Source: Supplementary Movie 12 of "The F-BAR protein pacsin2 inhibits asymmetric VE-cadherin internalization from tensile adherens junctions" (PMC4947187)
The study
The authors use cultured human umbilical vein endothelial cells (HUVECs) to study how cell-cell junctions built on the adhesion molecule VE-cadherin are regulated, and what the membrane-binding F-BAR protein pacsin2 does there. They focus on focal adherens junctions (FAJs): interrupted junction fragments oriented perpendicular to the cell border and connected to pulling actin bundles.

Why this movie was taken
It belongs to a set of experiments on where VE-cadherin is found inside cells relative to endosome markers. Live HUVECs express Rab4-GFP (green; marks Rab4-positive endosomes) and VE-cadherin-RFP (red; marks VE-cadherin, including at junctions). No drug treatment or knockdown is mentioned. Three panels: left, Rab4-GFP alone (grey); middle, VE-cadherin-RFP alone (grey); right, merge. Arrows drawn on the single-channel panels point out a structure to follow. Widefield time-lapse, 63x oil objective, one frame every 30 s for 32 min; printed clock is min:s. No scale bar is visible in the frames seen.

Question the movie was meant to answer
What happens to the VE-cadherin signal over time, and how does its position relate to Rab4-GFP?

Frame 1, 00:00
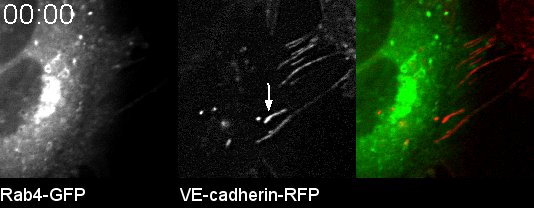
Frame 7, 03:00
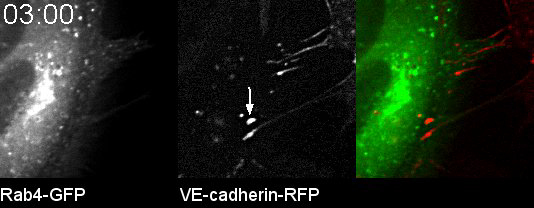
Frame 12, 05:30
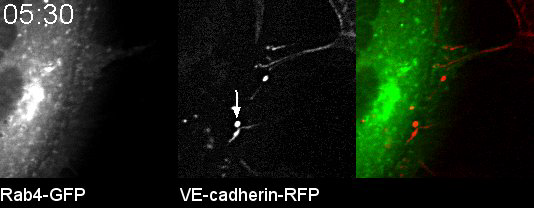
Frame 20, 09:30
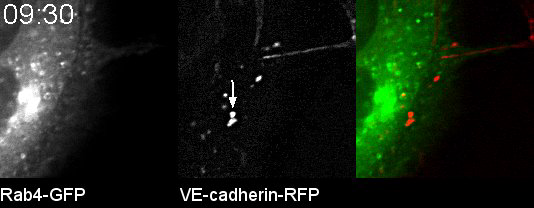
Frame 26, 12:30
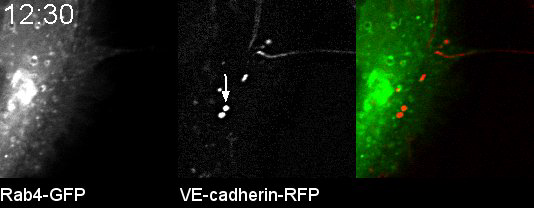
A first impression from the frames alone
Perpendicular junction streaks collapse asymmetrically, each into a large VE-cadherin body kept by the same cell. Frames: the arrowed streak, the lower streak, a higher streak and finally the last strand all shorten toward the Rab4-GFP cell, brighten or round up at the end nearest its nucleus, and stay with it while the neighbour leaves. No comparable large bodies are seen leaving with the neighbour. Knowledge: adhesive complexes are often drawn as symmetric, so an even split would be the simple expectation on rupture. Inference: the site of release is biased, perhaps because membrane at the inner tip bends or is pulled differently, or because one cell has stronger actomyosin pull. Whole FAJ remnants would then be taken up as units, unlike uptake in small clathrin-sized vesicles.

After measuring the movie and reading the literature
Torn cell junctions recoil mostly into one cell
As two blood-vessel cells part, the five finger-like adhesion streaks that could be followed at this one border recoil toward the same cell and round up or clump there, but what left with the other cell is only partly visible and uptake was seen for only some of the remnants.

Two endothelial cells part in this movie. Before saying what that means, the missing tests: one VE-cadherin colour, no surface or membrane label, no actin or force readout, and one border. Whose cadherin is kept, whether it is inside, and who pulls are all untested.

What is seen is a recoil. In five minutes the arrowed streak shortens from 30 to 9 pixels and its mean brightness rises from 125 to 170; two neighbouring streaks shorten and brighten as well. A top segment near the neighbour snaps back to the Rab4 cell by frame 11. The last strand lets go after about frame 27 and folds into a clump. Five of five followed streaks end with the Rab4-GFP cell. That is one event, not five.

The claim that nothing comparable leaves with the neighbour is weaker. A strict search found no bright blob there, but a lower threshold shows an object at the neighbour's edge, near the last strand's attachment, with 26 pixels and a signal of 3096 at frame 19. The retained top dot has 23 pixels and 2849. It leaves the field soon after. The far half of the last strand also fades without a visible destination.

Part of the one-sidedness looks mechanical. GFP is higher on the last strand than beside it in 15 of 15 readings over frames 17-25, and on the lower tail in 8 of 8, while the neighbour's red edge has none. These two streaks lie on the Rab4 cell's own protrusions. The arrowed streak shows no such enrichment, several early readings in the crowded upper zone go the other way, and the far half of the last strand has almost no GFP by frames 27-29.

Uptake is shown for fewer still. Rab4 at the arrowed body reaches 1.43 times its surroundings at frame 37; later values may be biased by a drawn arrow, and the merged pair is back to 0.91 at frame 65. The third body and last clump never gain Rab4. About a third of the clipped signal of the arrowed pair is lost by frame 33.

The source paper already argues for one-sided internalization from trailing ends and uses the arrowed streak as its example. Earlier work shows junction complexes pulled into the stronger-pulling cell; later work shows compaction and uptake by followers. One close paper could not be opened. None of four other movies clearly repeats the event. What is left is a small addition: the fate of several streaks at one border when cells separate.

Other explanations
1. Trans-endocytosis of the neighbour's VE-cadherin-RFP and membrane (about 30%; compatible with recoil). For: shown in HUVEC (PMC3946293), and the paper draws the FAJ as the neighbour's finger inside the retaining cell. Undecided: one RFP colour; the paper finds 9% of vesicles transferred.
2. Surface retraction-fibre remnants without uptake: about 40% for the third body and last clump; about 10% for the arrowed body. For: no Rab4 gain on the former. Against: arrow-free Rab4 rise at the arrowed body at frame 37.
3. A two-sided split, with the neighbour's share dim or out of view (about 30%). For: the red object at the neighbour's edge, similar in size and signal to the retained top dot, and the unresolved far half of the last strand. Against: the three largest early streaks are followed, in view, to the Rab4 side.
4. Unequal RFP expression between the cells (about 20%): cannot be tested; diffuse red in the Rab4 cell is only slightly above the gap (medians 7-10 vs 2-5 early).
5. Artefact (drift, focus, display clipping): under 5% for shortening and recoil; higher for the amount of brightening.

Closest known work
Nearest: PMC4947187 (source, opened). Same movie, same direction of uptake, same Rab4 endpoint for the arrowed FAJ. Left as new: the fate of the other four streaks when the cells separate, GFP-filled tethers on two, and remnants without Rab4.
PMC3946293 (opened, passages). Same: VE-cadherin complex with cytosol pulled into the cell exerting greater force; needs actomyosin. Differs: two colours prove transfer, it runs in both directions, and the cells need not separate.
PMC13404086 (opened, passages). Same: shortening, compaction and internalization into the follower cell. Differs: migrating contacts, not separation.
PMC8110786 (opened, passages). Trailing-end trafficking complex; no separation in the passages read.
PMC6159904 (engulfed cadherin fingers): could not be opened, known by citation only. It could already contain the remaining new part.

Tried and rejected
RFP bleed-through as the source of green on the strands: rejected, the neighbour's edge has GFP 0.0.
The top segment as a streak kept by the neighbour: rejected, it recoils by frame 11.
Rab4 on every retained body: rejected.
No red body at the neighbour: withdrawn after rechecking, because a check shows an object there above the lower threshold.
GFP tether under all five streaks: withdrawn, measured for two.
Full conservation of signal: not shown.
RFP origin from diffuse red: not decisive.

